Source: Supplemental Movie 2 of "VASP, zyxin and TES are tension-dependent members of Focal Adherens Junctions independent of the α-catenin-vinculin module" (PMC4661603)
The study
The authors examine actin-regulating proteins, among them zyxin, in cultured human umbilical vein endothelial cells (HUVECs) and in epithelial cell lines, and ask how these proteins relate to cadherin-based cell-cell junctions and to mechanical tension on them.

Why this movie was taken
It is one of three live recordings, each following a different protein, of cells given thrombin, a permeability factor that activates RhoA and induces actomyosin contraction. HUVECs were lentivirally transduced with mCherry-tagged α-catenin, used as a constitutive marker of the cadherin complex at cell-cell junctions, and eGFP-tagged zyxin. Live widefield imaging, 60x objective, 37 °C. Three panels show the same field: left, α-catenin (grey); middle, zyxin (grey); right, merge with α-catenin red and zyxin green. The printed clock runs from -00:29:00 to 00:15:30 (h:min:s), about 30 s per frame; thrombin is added at 00:00, although the word "Thrombin" is already printed before that. Images were sharpened and contrast-adjusted. Scale not given.

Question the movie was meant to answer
Does the distribution of zyxin, relative to the α-catenin-marked junctions, differ before and after thrombin, and if so, when and where?

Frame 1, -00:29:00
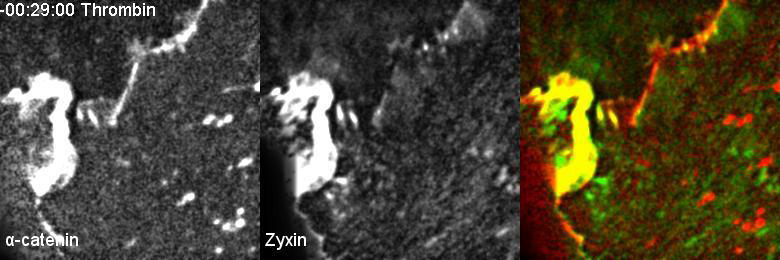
Endothelial cells hold the vessel lining together through VE-cadherin, whose cytoplasmic tail binds β-catenin and, through it, α-catenin, the link to actin. From other work, α-catenin unfolds under pull and recruits vinculin, while zyxin, a LIM-domain protein, gathers where actin is strained and helps bring in VASP to rebuild it. Thrombin will raise RhoA-driven myosin contraction, so the test is whether zyxin moves onto junctions as they are pulled harder.

Twenty-nine minutes before thrombin, the border between these HUVECs is already mixed. One stretch is a straight, thin α-catenin line with little zyxin, as expected where actin runs parallel to the membrane and pulls little across it. Next to it the junction is jagged, and zyxin sits in spots along it; nearby, short stubs lying across the border carry both proteins. These resemble focal adherens junctions, where actin bundles pull end-on, so resting contractility probably loads some contacts already. The massive contact at the left is saturated in both channels, perhaps overlapping or ruffling membrane, so its overlap says little about recruitment. Inside the cells, zyxin also forms faint streaks, probably focal adhesions or stress fibres, while α-catenin puncta largely lack it and may be vesicles.

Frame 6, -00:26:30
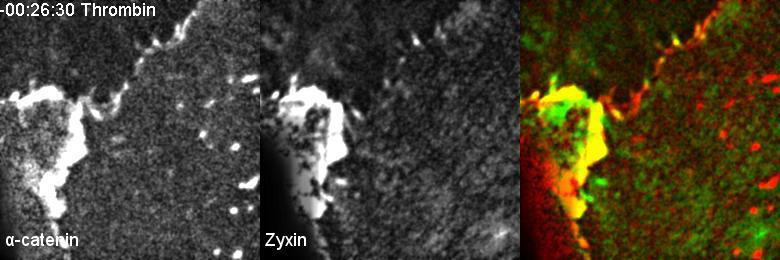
Without thrombin, this junction is already switching between quiet and pulled states. The straight α-catenin line holds for about a minute, then kinks and thins in places, and by now is a chain of short, oblique segments. Small zyxin spots appear on some of these segments, where there was little zyxin before, while others stay α-catenin only. The likely cause is a local rise in actomyosin pull, with actin bundles attaching end-on and zyxin joining where they are strained; a protrusion from either cell could also buckle the border. Zyxin recruitment thus looks local and patchy, which sets the baseline for thrombin.

The massive contact swells toward the neighbour within 30 s, then narrows to an angular band, a pace that favours ruffling or overlapping membrane over stable junction assembly. Beside it, short zyxin streaks without α-catenin stay nearly in place, as focal adhesions would, whereas the α-catenin puncta shift between frames, supporting vesicles.

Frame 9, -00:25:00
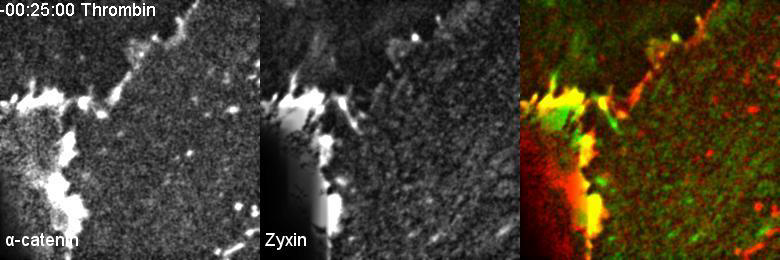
The thick edge of the left cell is remodelling by local protrusion and withdrawal, still without thrombin. Its continuous band splits within 30 s. The upper part then shrinks to separate lumps while the lower part pushes out toward the neighbour and partly draws back. α-catenin and zyxin move together, so this is better explained by ruffling, thick membrane than by zyxin being recruited to a fixed junction; saturation hides any change in their ratio.

Where the upper edge withdraws, an oblique zyxin streak becomes clear at the corner, with α-catenin mainly at its junction end. It could be an actin bundle pulling end-on at the contact, or a focal adhesion uncovered as the edge withdraws.

Along the thin border, one zyxin spot holds its place on the α-catenin line throughout, suggesting a lasting loaded site, while most neighbouring segments stay zyxin-poor. Beside it, a faint veil with both proteins bulges toward the upper cell, probably a small lamellipodium. Protrusion therefore reshapes this border too, alongside any pull.

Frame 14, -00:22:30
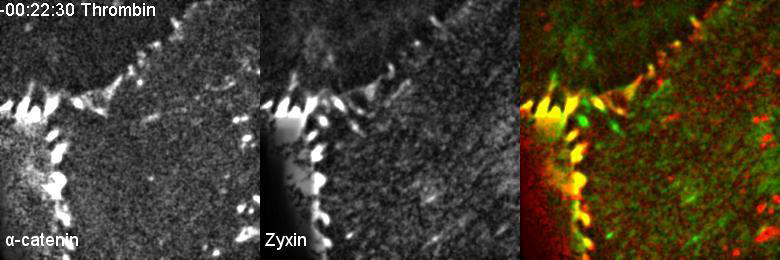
Still without thrombin, the left cell's thick border resolves into separate, anchored contacts. Its broad side band narrows and splits over about two minutes into a row of short lumps carrying both proteins, several tilted across the border, and the contact at the corner becomes a comb of teeth. Several lumps keep their place as the membrane between them thins. That corrects my emphasis on ruffling: ruffles probably covered or joined contacts that look more like focal adherens junctions, held by end-on actin bundles. Withdrawal of overlapping membrane could expose them without any rise in pull, and saturation still hides the zyxin-to-α-catenin ratio.

Near the corner, a new zyxin spot with little α-catenin appears and persists, probably a focal adhesion.

The thin border breaks further into short oblique segments, more of them with zyxin. The zyxin spot I called lasting fades by the end, so loading there seems to turn over within minutes. A small veil carrying both proteins spreads near the corner in the last minute, probably a lamellipodium.

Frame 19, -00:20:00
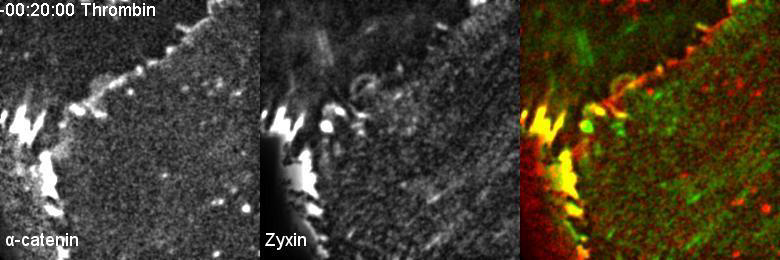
Still without thrombin, the thin border is returning to its quiet state. Over about two and a half minutes its short oblique segments join into a straighter, nearly continuous α-catenin line, and zyxin fades from most of it, leaving a few side stubs and spots. This is the reverse of the earlier fragmentation, so zyxin leaves as well as arrives while the cadherin complex remains. Relaxed end-on pull would explain both changes, although fresh cell-cell contact after protrusion could also fill the gaps. Protrusion does continue near the corner: zyxin flares on the small veil at -22:00 and disperses within 30 s, and at -20:00 a faint loop carrying both proteins bulges there, probably a small ruffle.

The left cell's side lumps join step by step: α-catenin links most of them into one column between -22:00 and -21:00, while zyxin stays in separate lumps until it thickens along them at -20:00. Growing contacts or membrane folding over them could both do this. The corner comb loses teeth and separates from this band. Nearby, the zyxin-rich spot persists, supporting a focal adhesion. In the upper cell, parallel zyxin streaks sharpen without α-catenin, probably stress fibres or adhesions.

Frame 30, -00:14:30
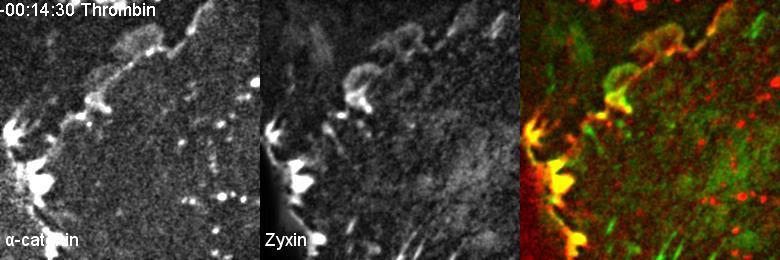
Still without thrombin, the thin border stays mostly in its quiet, continuous α-catenin state while it sends out brief membrane lobes, all bulging over the upper cell's side. The small loop near the corner grows into a full lobe by -19:00, others follow along the border within a minute or so, and new ones rise by -15:30 and -14:30. Zyxin concentrates at several of their curved rims while α-catenin fills them faintly, as expected of lamellipodia, with zyxin at the actin-building edge. In other endothelial studies, similar junction-associated lamellipodia create new VE-cadherin contacts (PMC5738342). Much of the zyxin near this border is therefore probably protrusive rather than tension-recruited. An intense, zyxin-dominated patch at the upper end flares around -18:30 to -17:00, then fades, leaving short streaks that are probably adhesions.

The left cell's broad side band splits again by -17:00, and two of its lumps later rejoin, still rich in both proteins. The corner comb shrinks toward a single contact. The zyxin-rich spot beside it finally fades, so that presumed adhesion lasted minutes, not indefinitely.

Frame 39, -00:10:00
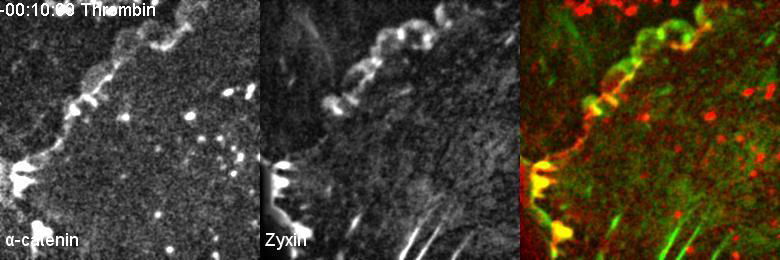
Still without thrombin, protrusion at the thin border comes in waves. The earlier lobes collapse by about -13:00, leaving a thin α-catenin line with little zyxin along most of its upper stretch. By -10:00 a row of new lobes bulges over the upper cell's side, with zyxin at their rims and α-catenin mainly on the line below. The line persists between waves, so zyxin here follows actin assembly in lamellipodia more than cadherin content. One spot behaves differently: from -12:30 to -12:00 both proteins gather in a compact cluster with stubs across the border, perhaps a pulled contact or a folded, collapsing lobe. Nearer the corner, the border smooths and loses its zyxin spots, as a relaxed junction would.

The left cell's side contacts shift away from the neighbour's interior while nearby zyxin streaks hardly move, and the contacts become narrow teeth, consistent with end-on pull. The corner comb shifts the same way and leaves the field by about -10:30, so its fate is unknown. The neighbour's parallel zyxin-only streaks lengthen and intensify, probably growing adhesions or loaded stress fibres.

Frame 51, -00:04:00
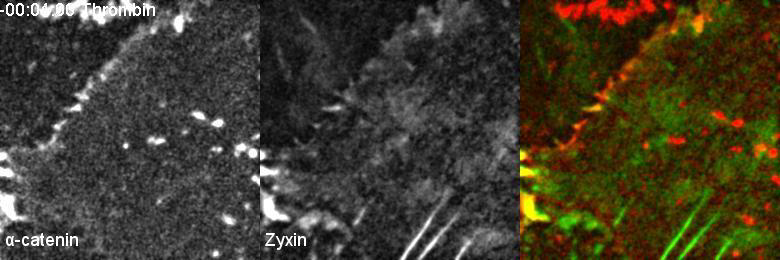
Still without thrombin, the thin border switches from protruding to looking pulled. Two of its lobes round up into zyxin-rimmed loops by -09:00 and fold back by -08:30, and a compact zyxin-rich cluster gathers on the border at -07:30 to -07:00. At -06:30 a zyxin-rimmed loop opens from that spot over the upper cell, and by -06:00 it and most of the zyxin are gone while α-catenin stays. The burst therefore fits another brief protrusion better than lasting recruitment by tension. The line then breaks into a comb of short α-catenin segments lying across the border, as if actin bundles were attaching end-on. By -04:00 one of these carries a clear zyxin spike and others very little, so even a pulled-looking contact need not gather much zyxin.

The left cell's contacts keep moving away from the neighbour while nearby zyxin streaks hold their place, and they taper into points, which strengthens the case for pull. Beside them, a zyxin-rich arc with little α-catenin appears from -05:00 and becomes lumpy, probably a ruffle. The long parallel zyxin streaks persist, so those adhesions or stress fibres outlast the junctional zyxin.

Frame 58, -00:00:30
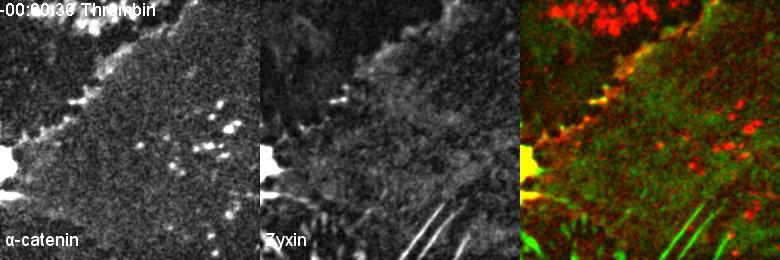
In the last minutes before thrombin, the thin border shows two kinds of zyxin side by side. The zyxin spike seen at -04:00 stays on its α-catenin stub across the border up to -00:30, making it the best candidate so far for a contact held under end-on pull. Just above it, a membrane lobe rich in zyxin but weak in α-catenin flares at -02:00, rounds up by -01:30 and mostly collapses by -01:00, while the junction remains. That brief burst again fits actin assembly in a ruffle better than tension.

The left cell's separate contacts partly merge into thick wedges rich in both proteins, and the lower one draws out a thin tail. Merging could mean growing contacts or overlapping membrane. The zyxin-rich arc below is gone by -03:30, supporting a ruffle, and a row of short zyxin streaks without α-catenin takes its place, probably new focal adhesions. Baseline zyxin is therefore patchy; a thrombin effect should be broader or longer-lasting.

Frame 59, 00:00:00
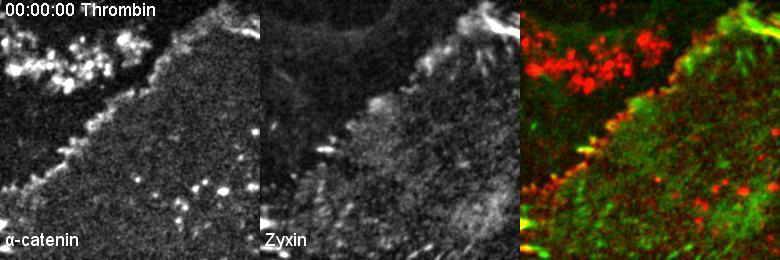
At the moment of thrombin addition, the cells show no clear response yet. The field has jumped, probably because the dish moved, so most apparent change is new territory: the border, its spike and the α-catenin puncta are all displaced together. The left cell's thick contacts are now mostly out of view, as are the neighbour's long zyxin streaks.

Matched by its landmarks, the thin border is much as before. The stub lying across it still carries both proteins, which supports a lasting loaded contact, while the patch above remains zyxin-rich and the lower stretch stays mostly α-catenin. Fine zyxin flecks and haze seem clearer inside the neighbour, but a focus change could explain that.

The newly visible upper end holds a thick, zyxin-rich contact flanked by short zyxin-only streaks, probably focal adhesions. Across the border, the full cluster of α-catenin puncta lacks zyxin, fitting an internal vesicle pool. Later comparisons must follow the same junction, not the same field position.

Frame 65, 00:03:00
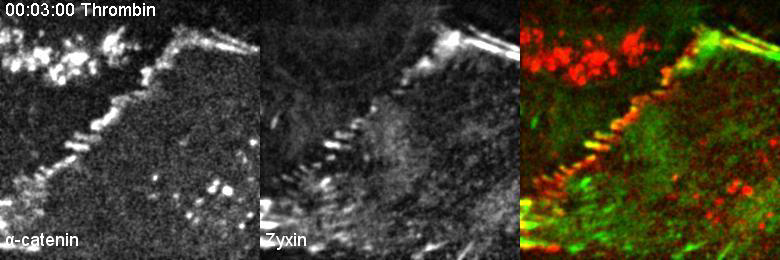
Thrombin's contraction probably begins to reach the junction, and the cadherin complex responds first. From 00:00 to about 02:00 α-catenin on the thin border strengthens by roughly a quarter and becomes a firmer line, while the α-catenin cluster inside the upper cell does not change, so refocusing is an unlikely cause. The amount of zyxin along this stretch hardly rises yet, but its pattern changes. The short stub beside the loaded one, which had only a zyxin spot at 00:00, carries zyxin along its length by 02:00, and by 03:00 small zyxin stubs form a row along the lower stretch, on α-catenin that is still mostly a continuous line. No ruffling lobe precedes them, so RhoA-driven myosin may be starting to pull end-on through actin bundles, straining them and retaining zyxin. The middle stretch has much α-catenin and little zyxin, so the response is uneven.

At the upper end, the thick contact draws into a sharp corner with straight parallel bands rich in both proteins, as if under tension. The zyxin-only streaks beneath it fade by about 02:00 to 03:00, probably adhesions disassembling, although focus could contribute. Near the lower border, zyxin streaks multiply inside the cell, first as a ladder-like row, suggesting newly loaded stress fibres or adhesions. No clear gap opens.

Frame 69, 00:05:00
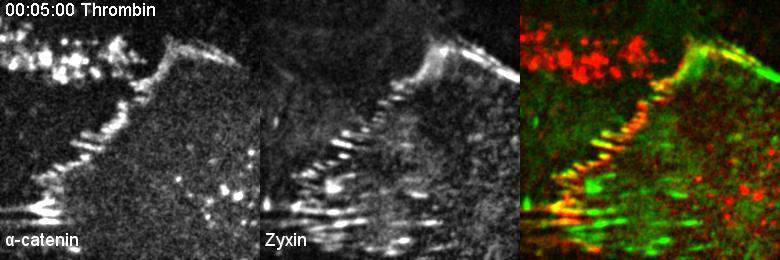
Thrombin's contraction is now loading more of the junction, and zyxin builds up where it does. Along the lower stretch zyxin nearly doubles between 03:00 and 05:00 while α-catenin stays about level, and it lies in a nearly regular comb of parallel stubs across the border. The middle stretch, rich in α-catenin, turns serrated from about 04:00 and gains only fine, dim zyxin teeth, while the loaded pair lengthens. Reshaping of existing cadherin complexes, rather than new junction, best fits end-on pull by actin bundles that strain and recruit zyxin.

At the lower corner, thick contacts rich in α-catenin and zyxin slide toward the neighbour's interior, opposite to their baseline movement. They converge into a wedge by 04:30 and trail thin α-catenin tails, while nearby zyxin-only streaks shift much less. The neighbour is probably now pulling harder, with the other cell still attached. Those streaks sharpen along the same axis, probably as loaded adhesions or stress fibres. The diffuse α-catenin between wedge and comb condenses into a narrow link, with no clear gap.

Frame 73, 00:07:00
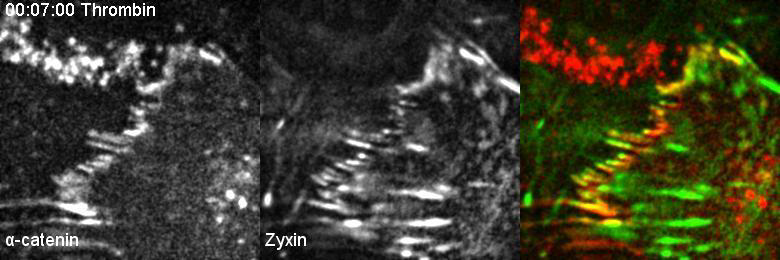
Thrombin's contraction now visibly displaces the junction while keeping zyxin on it. From 05:00 to 07:00 the lower border slides steadily toward the neighbour's interior, whereas its upper anchor moves much less, so the border becomes steeper and stepped. The loaded pair of stubs lengthens, and zyxin stays on the comb instead of dispersing within a minute as it did after baseline ruffles. The neighbour probably pulls through end-on actin bundles while the cell opposite resists: the lower wedge drags lengthening α-catenin tails behind it. The serrated upper-middle stretch remains richer in α-catenin than zyxin, so recruitment is still uneven.

In the neighbour, fewer but longer and stronger zyxin streaks stand out along the pulling axis and move less than the border, as maturing focal adhesions would. The condensed α-catenin link above the wedge did not last; it spreads into a diffuse mesh with weak zyxin, perhaps overlapping or slackened membrane. Without a membrane marker, small gaps between stubs cannot be excluded.

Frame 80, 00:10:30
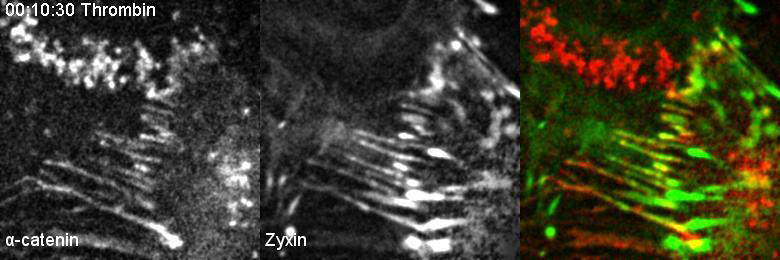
Thrombin's contraction is now stretching the junction into long strands that keep both cells attached. The lower border's advance slows until about 08:00, then its stubs lengthen quickly. Their ends on the neighbour's side retreat with it, while the opposite ends in the upper comb stay nearly in place. The mesh I thought might be slack is drawn into taut strands by 09:00. Dark spaces widen between strands, so gaps are probably opening, though membrane is unlabelled.

Zyxin persists along these strands but comes to favour the half nearest the neighbour. In the far half of the lowest strand, zyxin falls by about 40% from 09:00 to 10:30 and α-catenin by only about 15%. Strain may therefore be highest near the pulling cell; the far tails could be trailing membrane tethers. The upper-middle stretch, previously zyxin-poor, is now also a comb carrying zyxin, so recruitment has spread.

The retreating border reaches the neighbour's zyxin-only streaks by about 10:00. They thicken and move less, probably as loaded focal adhesions, so zyxin overlap there is not all junctional. At the upper end, the compact α-catenin band disperses while zyxin streaks remain.

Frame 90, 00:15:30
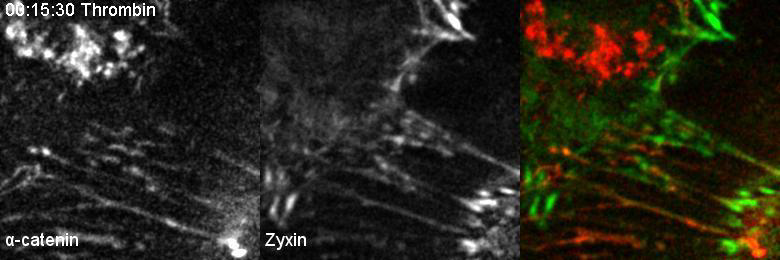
Thrombin's contraction now overcomes much of this contact: links fail from the lower border upward, and in the last 30 s the neighbour tears away along the upper border. The lowest strand thins first, losing much of both proteins by 11:30 but keeping a dim line of each to the end. The strands above it lose their strong zyxin between 12:30 and 13:30 and leave faint fragments and tails of both proteins. The upper stubs instead lengthen and stay attached and zyxin-rich until 15:00, as if the load had shifted to the surviving links.

The break comes between 15:00 and 15:30. The neighbour's hazy α-catenin and zyxin signal vanishes there, exposing a broad dark gap beside the upper cell's concave, zyxin-lined edge. The stubs collapse into dim fragments, some still carrying α-catenin. Zyxin loss along strands that keep some α-catenin is consistent with release of tension, but strand thinning lowers both signals, so the order is not certain. A few long strands still bridge the cells, probably as membrane tethers.

The neighbour's zyxin-rich adhesions are now farther back with its edge, by sliding or turnover, so they are not firmly fixed. Junctional zyxin thus rises with pulling, then falls as contacts fail.

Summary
Endothelial cells hold together through VE-cadherin, which α-catenin links to actin. Actomyosin pull loads these contacts, and in other work zyxin gathers where actin is strained. Before thrombin, the border kept changing state. It broke into oblique segments with some zyxin spots (-26:30), returned to a nearly continuous, zyxin-poor α-catenin line (-20:00), sent out zyxin-rimmed lobes (-19:00 to -06:30), and then became a short comb with one clear zyxin spike (-04:00). After thrombin, α-catenin on the border strengthened first (by 02:00), with small zyxin stubs forming a row by 03:00. End-on pull probably then spread: zyxin on the lower stretch nearly doubled by 05:00, in a nearly regular comb. The lower border slid toward the neighbour (05:00 to 07:00), and its stubs stretched into strands (08:00 to 10:30). Strands then failed from the lower border upward (11:30 to 13:30). Between 15:00 and 15:30 the neighbour tore away along the upper border, leaving a broad gap crossed by a few strands.

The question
Yes, at this junction zyxin's distribution differs after thrombin. At baseline it is patchy on the α-catenin border, and some sites come and go within minutes (-29:00, -20:00, -04:00). From about 02:00 to 05:00 it spreads along α-catenin stubs lying across the border, most strongly on the lower stretch after 03:00; the 05:00 frame shows this best. It then falls strand by strand, staying on the upper stubs until 15:00, just before they break (15:30). The answer is clear for this border but partial in general: the field jumped at addition, thick contacts were saturated, some baseline contacts already carried zyxin, and there is one field with no vehicle control. Tension itself was not measured, although in a companion recording the ROCK inhibitor Y-27632 clears zyxin streaks from a junction within about six minutes while α-catenin remains, as a tension-dependent pool would behave.

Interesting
First, as the lowest strand stretches, its far half loses more zyxin than α-catenin (09:00 to 10:30), and zyxin favours the half nearest the pulling cell. Zyxin may report current load, while α-catenin marks surviving links. Only fairly unsure support: it is one strand, and later thinning dims both proteins. Laser-cutting single strands while measuring the zyxin-to-α-catenin ratio would test this.

Second, baseline lobes carry zyxin at their rims, with little α-catenin, and often collapse within minutes. Zyxin near junctions may therefore also serve protrusion. Fairly sure of the pattern, less of the cause. Imaging a membrane marker with actin while inhibiting Arp2/3 or myosin would separate the two roles.

Third, a dense α-catenin cluster in the cell across the border lacks zyxin and persists through thrombin (05:00, 15:30). It may be an internal vesicle pool or an overexpression artefact. Unsure. Surface VE-cadherin antibody uptake, endosome markers and staining of endogenous α-catenin would distinguish these.

